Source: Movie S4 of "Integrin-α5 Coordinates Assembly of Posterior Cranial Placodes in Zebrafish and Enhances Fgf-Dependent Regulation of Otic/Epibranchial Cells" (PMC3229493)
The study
The authors knock down the extracellular matrix receptor subunit Integrin-α5 (itga5) with a morpholino in zebrafish embryos, track labelled cells by time-lapse, and ask what itga5 does in the formation of cranial placodes, the ectodermal thickenings that give rise to sensory organs and ganglia.

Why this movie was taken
It is the knockdown half of a pair; a separate movie shows a control embryo. A living neuroD:EGFP transgenic embryo injected with itga5 morpholino is filmed by fluorescence microscopy, mounted in agarose. Green is EGFP driven by neuroD, which marks trigeminal precursors and also precursors of the anterior lateral line. The matching figure shows dorsal views with anterior to the top; this is presumably the same view, with both sides of the head in one panel. The movie runs from 11.5 to 14.0 hours post-fertilization; images were taken every 3 min. No clock, labels or scale bar are visible in the frames supplied. White margins in the last frame probably reflect a shift of the image, not biology.

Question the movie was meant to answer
How do the neuroD:EGFP cells on each side of the head move and arrange themselves over this period when itga5 is knocked down?

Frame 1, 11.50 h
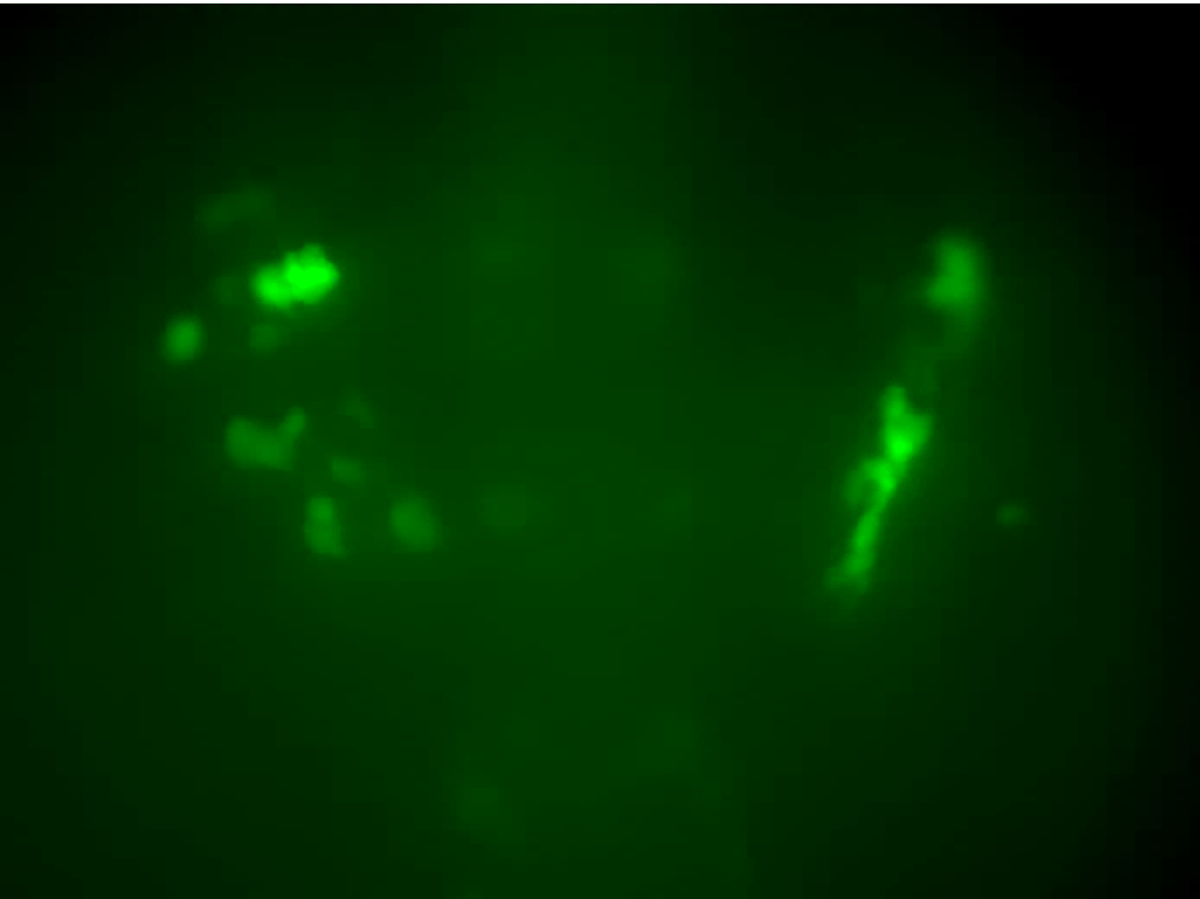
At this stage the trigeminal placodes are being assembled: neuroD-positive precursors, initially spread through the ectoderm beside the future brain, normally move together into a compact group on each side of the head, from which trigeminal sensory neurons form. The reporter also marks anterior lateral line precursors, so not every labelled cell here need be trigeminal. Integrin-α5 pairs with β1 to form a fibronectin receptor, which could give these cells traction, guide them along the matrix or help hold the ectoderm in order. Knocking it down tests whether precursors can still converge and stay together.

At 11.5 h, neurogenic precursors have switched on neuroD on both sides, so specification has at least begun despite the morpholino, but neither side has a single compact placode. On the left (assuming a dorsal view, anterior up), one strongly expressing cluster lies anteriorly, with dimmer cells and small groups scattered behind it, some closer to the midline. On the right, the cells form a long, narrow anterior-posterior file with a weakly labelled stretch separating its anterior group, plus one outlying lateral cell. Dimmer cells may have started expression later or lie out of focus. Some dispersal is normal: in the control embryo at the same age, cells also trail anterolaterally, and its two sides also differ. There, however, each side already has a dense group at its posteromedial end for the others to join, which is missing here, especially on the left. The asymmetry could partly reflect a tilted embryo.

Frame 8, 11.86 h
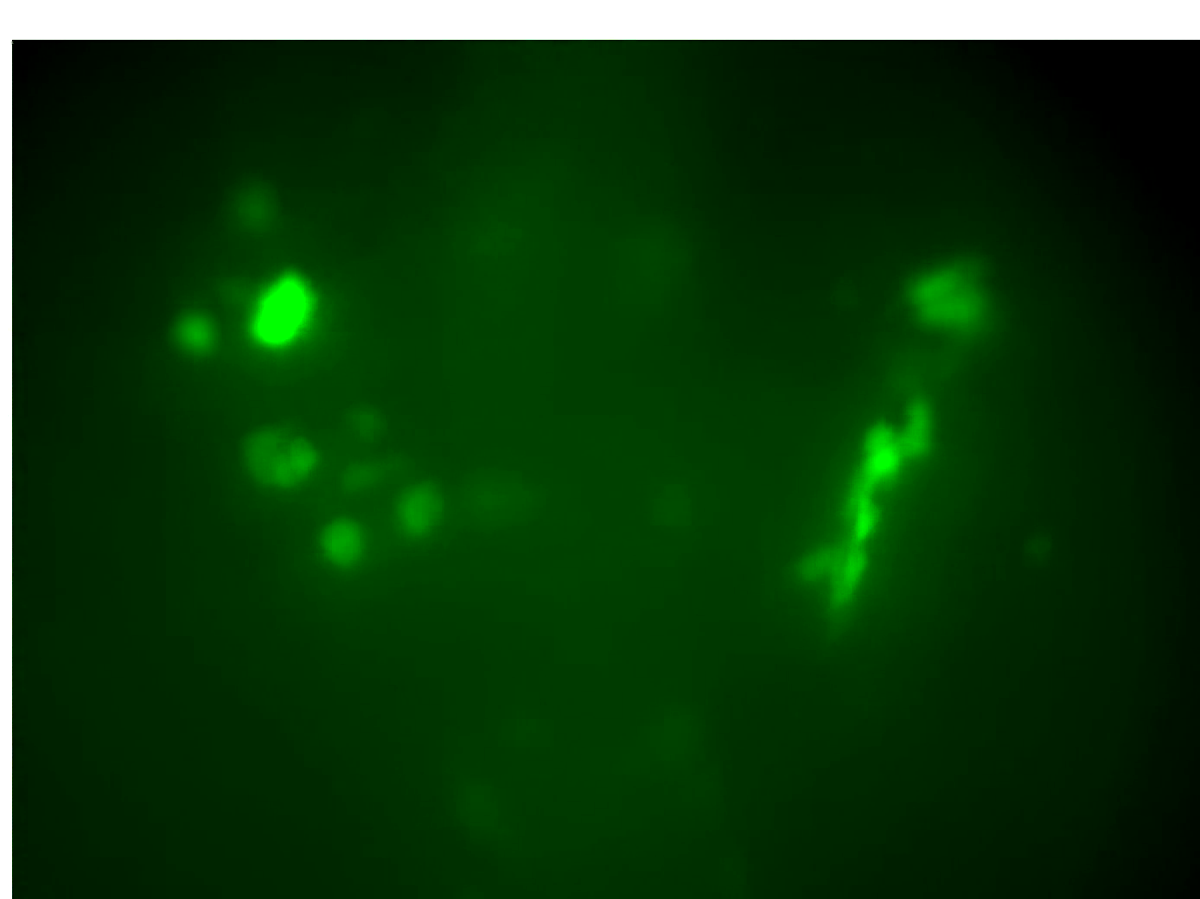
The labelled cells rearrange locally but do not gather into a single placode on either side. On the left, the strongly expressing anterior cluster turns from lying across the head to lying along it and shifts posteriorly by nearly half its own length. It looks smoother from about 11.7 h, but it does not become smaller: its length hardly changes and its area grows while its brightest parts saturate, which fits continued EGFP accumulation better than tighter packing. The notched group behind it closes into a rounder cluster, and some smaller groups also round up. These groups stay separate, so the precursors can apparently still cohere with close neighbours, probably through cadherins, while long-range convergence is not evident. Cell division or a focus change could also alter these outlines.

On the right, the file keeps its length and its gap from the anterior group, which broadens. Cells at the file's posterior end now project toward the midline, and the lateral outlier fades and shifts farther out and back rather than joining. Neither side becomes less spread in these twenty minutes, and the distance between the two sides hardly changes.

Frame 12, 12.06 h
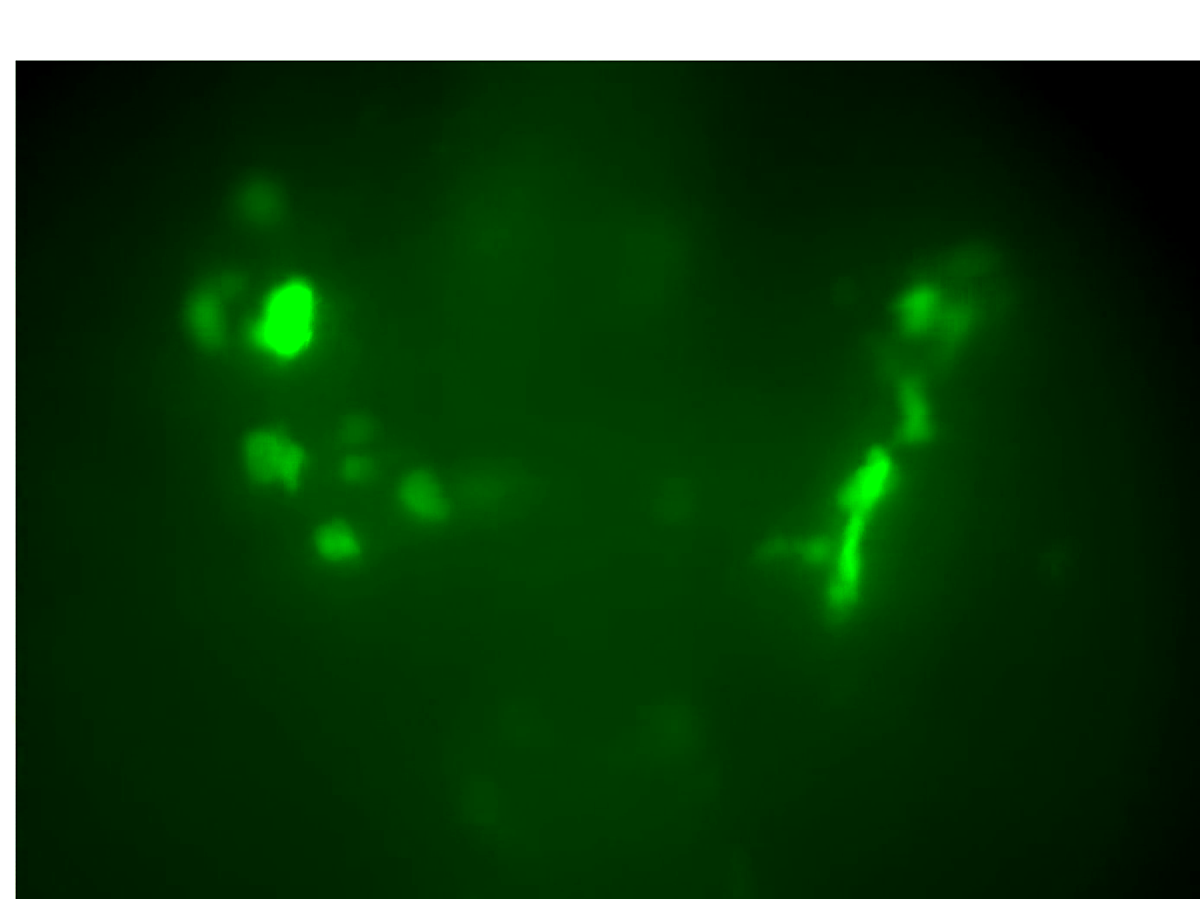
The knockdown precursors keep moving and swapping neighbours without net convergence, so the defect, if there is one, looks more like poor coordination than paralysis. Since 11.5 h the labelled cells on each side have stayed about as spread as they began, whereas in the control embryo each side has already contracted by roughly a sixth. On the right, the file breaks up: its anteriormost cells separate from the rest, while the anterior group loosens into several parts and spreads back toward them, so one gap narrows as another opens. The posterior cells' midline-directed branch lengthens steadily into a thin chain, and the faint outlier drifts farther laterally. These opposing directions would fit cells lacking a shared fibronectin cue, although single cells may also wander in controls.

On the left, the strongly expressing mass stays a single body, and its lateral neighbour elongates and edges closer. The cluster behind becomes irregular, ending with a short posterior projection, so its earlier rounding was temporary. These precursors can evidently still change shape, perhaps using other integrins, residual Integrin-α5 or cadherin contacts. The left groups remain separate.

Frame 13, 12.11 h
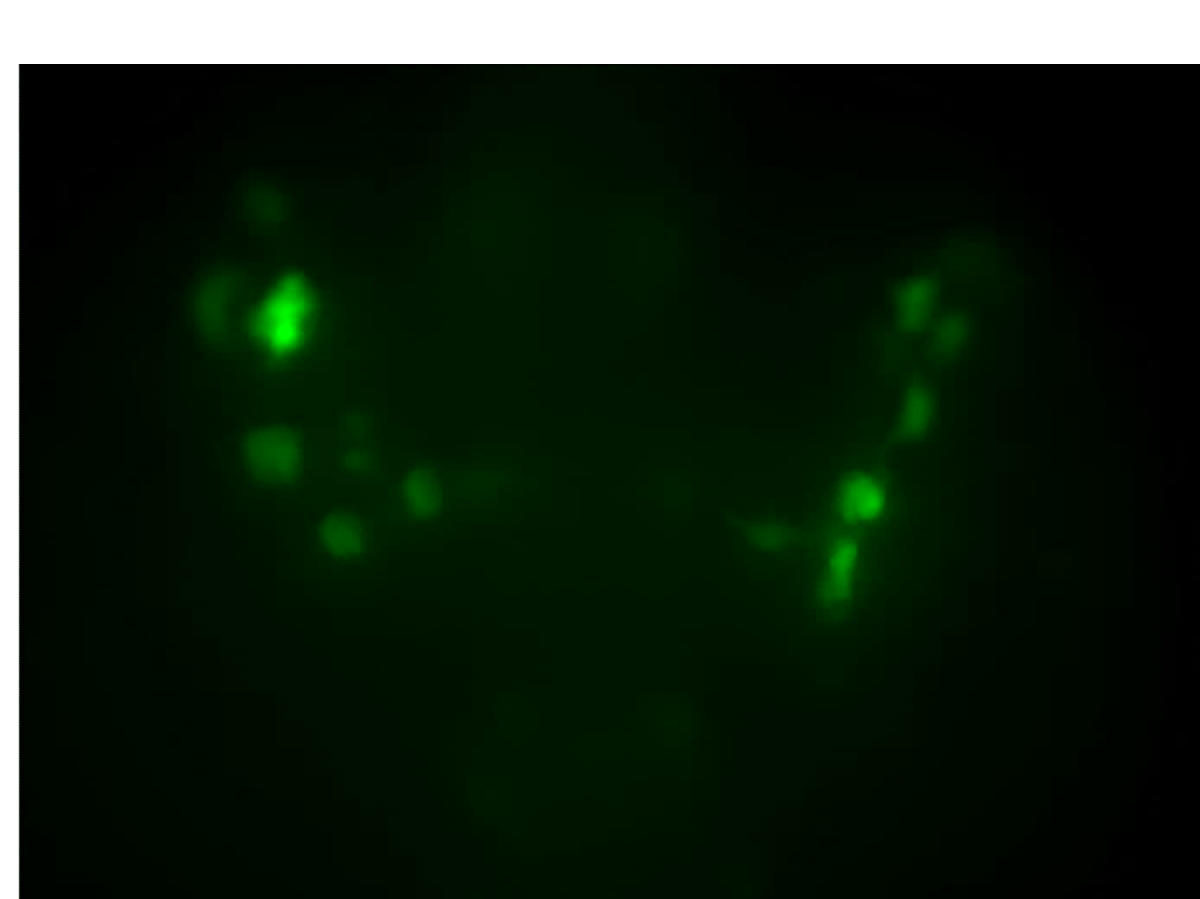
On the right, the posterior precursors are separating into individual cells rather than tightening into a placode. One cell of the file rounds up, and a gap opens between it and the cells behind. The midline-directed branch now resolves into a spindle-shaped cell with a thin, pointed process reaching anteromedially, so it looks motile and polarised despite the knockdown. The rounding could be retraction after weak adhesion or the start of mitosis, but no division is visible. A fine strand trailing from the next cell forward toward the file suggests some contact persists.

On the left, the cluster behind the anterior mass loses its posterior projection and becomes blocky again, so these protrusions turn over within minutes, yet the groups stay apart.

Cells and background dim together in one 3-minute step, indicating an exposure change, not reporter loss. With less saturation, the anterior left mass shows its lumps again, so it is still a group of distinguishable cells or lobes.

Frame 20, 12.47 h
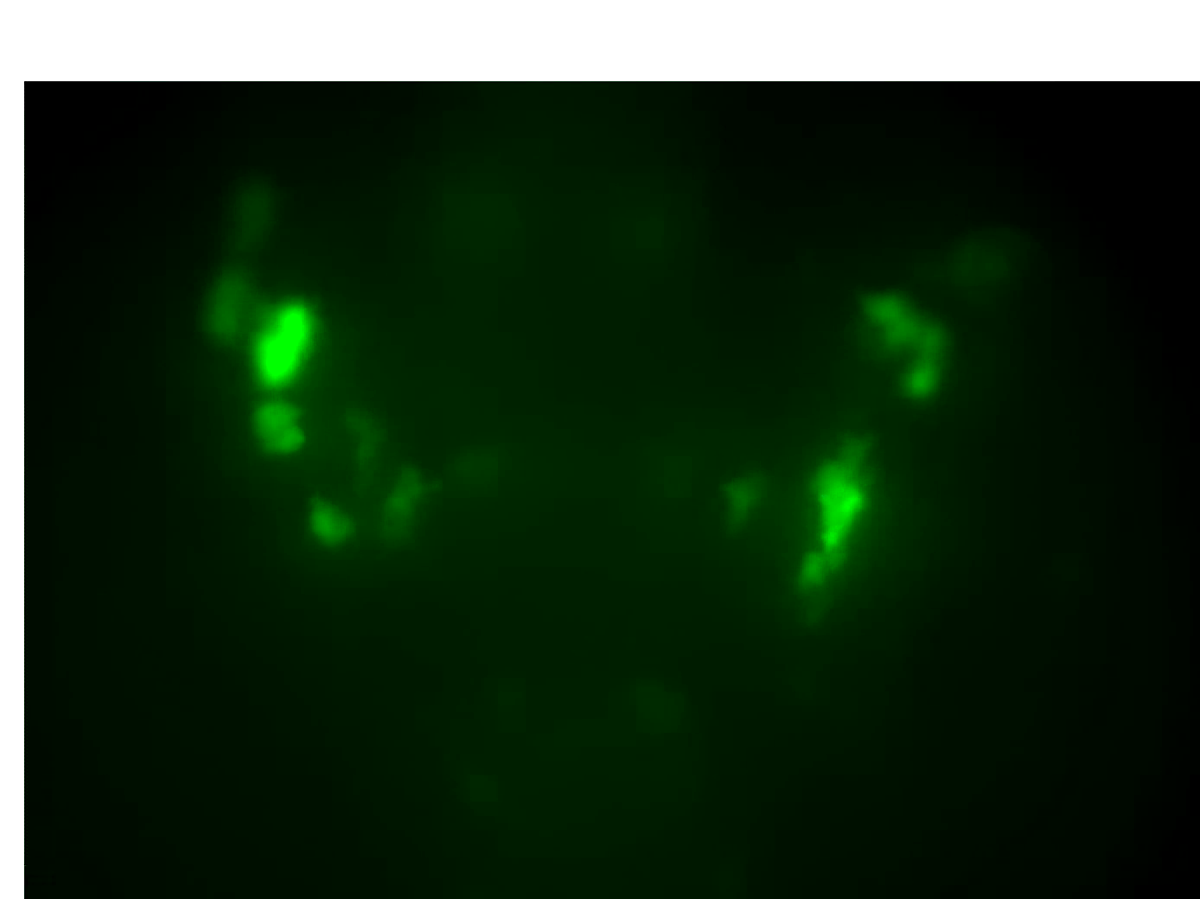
The precursors now regroup locally, so knockdown cells can still close gaps and rejoin neighbours, but only into several small aggregates. On the left, the strongly expressing mass and the cluster behind it come together until they almost touch. Relative to the hindbrain, most of this closing comes from the mass moving posteriorly, while the cluster moves forward only a little, so the cluster is not simply being drawn in; cell-cell adhesion may act once they meet. The medial cells elongate, and one extends a fine process toward the midline without joining.

On the right, the cell element bridging file and anterior group stretches, then parts in two by about 12.2 h. One piece joins the anterior group, which closes into a curved chain, and the other joins the file. This could be a division or two overlapping cells separating. The file's posterior cells fuse into one continuous streak, so the separation I described at 12.11 h was temporary. The spindle-shaped cell retracts its process yet keeps drifting anteromedially, away from the file.

Up to 12.32 h the brightest EGFP signal on both sides rises by about a fifth over a steady background, which suggests the reporter is still accumulating. The later jump also raises the background, so it does not show increased neuroD expression.

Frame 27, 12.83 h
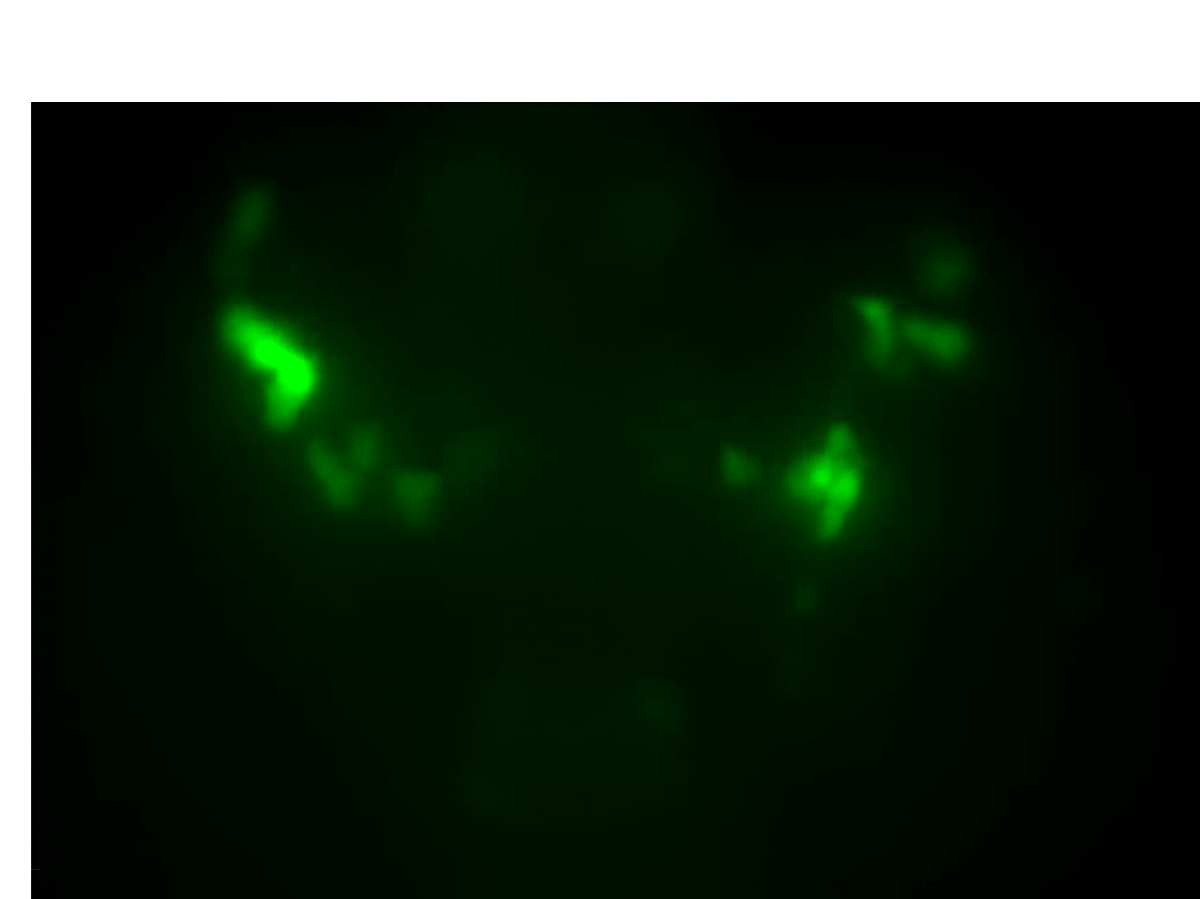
The precursors now consolidate noticeably, so knockdown of Integrin-α5 has not abolished coalescence. On the left, the strongly expressing mass rounds up by about 12.6 h, opens into lobes by 12.7 h, then joins its lateral neighbour and the cluster behind into one oblique band. Rounding then lobing could reflect a division, but in a group this bright I cannot separate that from neighbours rearranging. Cell-cell adhesion probably holds the merged band together. Behind it, two dim groups meet in a V, while the most medial cells stay apart.

On the right, the file shortens into a compact, lobed cluster, leaving a faint cell behind. The spindle-shaped cell turns toward it and seems to bridge to it, but separates again by 12.83 h, suggesting transient contact. The far lateral outlier stops drifting outward but does not come back; instead a faint anterolateral cell edges inward toward the anterior group. That group meanwhile splits in two and remains separate from the file, so the gathering is local rather than into one placode. In the control embryo at this age, each side is already one rounded mass with at most a short anterolateral tail, so assembly here lags behind or is misdirected.

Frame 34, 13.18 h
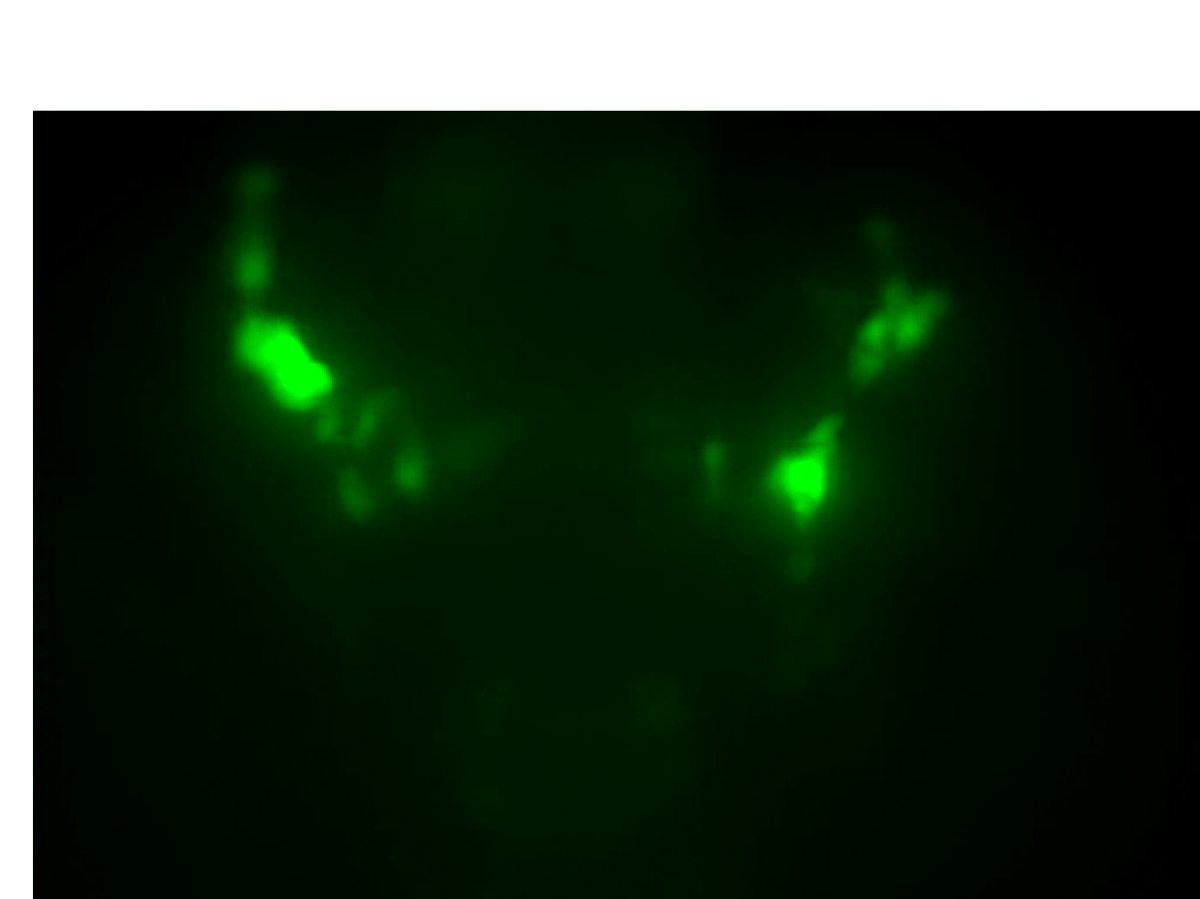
The right-hand precursors now gather at both ends of their territory, so Integrin-α5-depleted cells still aggregate, although into two clusters rather than one placode. In the anterior group, the two pieces first resolve into smaller cells, then close the gap between them from about 13.03 h. One faint anterolateral cell joins them, making the earlier split temporary. The posterior cluster does not shrink but lengthens by about a fifth, extending a tapered projection toward this group and narrowing the space between them. Cadherin contacts probably hold each cluster together; the projection may be a searching protrusion or a cell leaving. The cluster's signal rises while the background barely changes, so EGFP is probably still accumulating, though cells stacking in depth could add to it. The spindle-shaped cell stays medial, stretched along the head's axis.

On the left, the merged band brightens and stays elongated, with little change in length, while its surroundings stay dispersed. One limb of the V divides or separates into two elements by 12.93 h; one moves up to the mass, the other stays behind. A distinct cell appears at the mass's anterior end by 13.13 h, then separates from it, so gathering and dispersal coexist.

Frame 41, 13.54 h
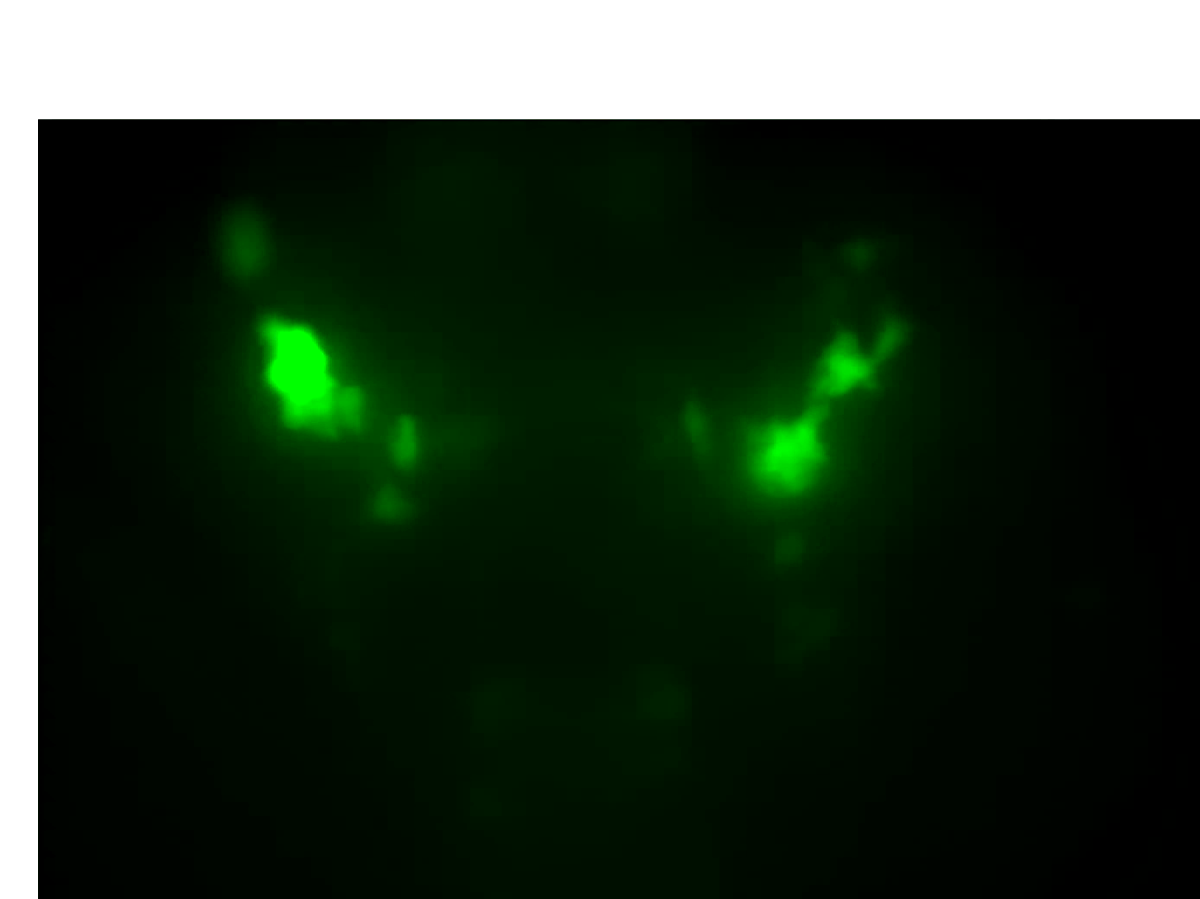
The two right-hand groups now link up, so Integrin-α5-depleted precursors can close a long-standing gap. The anterior group first packs into a tapered wedge by about 13.3 h and moves posteromedially, while the posterior cluster shifts forward and toward the midline and its projection is drawn into a broader body. A narrow bridge spans them by about 13.49 h and thickens by 13.54 h, which makes a departing cell unlikely. Cadherin contacts may be pulling them together, although overlap in depth could mimic contact. An anterolateral cell meanwhile stretches away from the wedge, and the spindle-shaped cell shortens back at first, then moves forward again, still medial and separate. The faint cell left behind the file follows the cluster forward without catching it.

On the left, the nearer of the two anterior cells elongates and apparently rejoins the mass by about 13.44 h, and small cells behind it are taken in too. One dim anterior cell and two posteromedial cells remain outside, so consolidation is substantial but incomplete on both sides.

Farther back, beside the hindbrain, faint neuroD-positive cells are now visible on both sides. The control embryo shows a similar pair, so this later population, perhaps anterior lateral line precursors, still switches on neuroD in the knockdown.

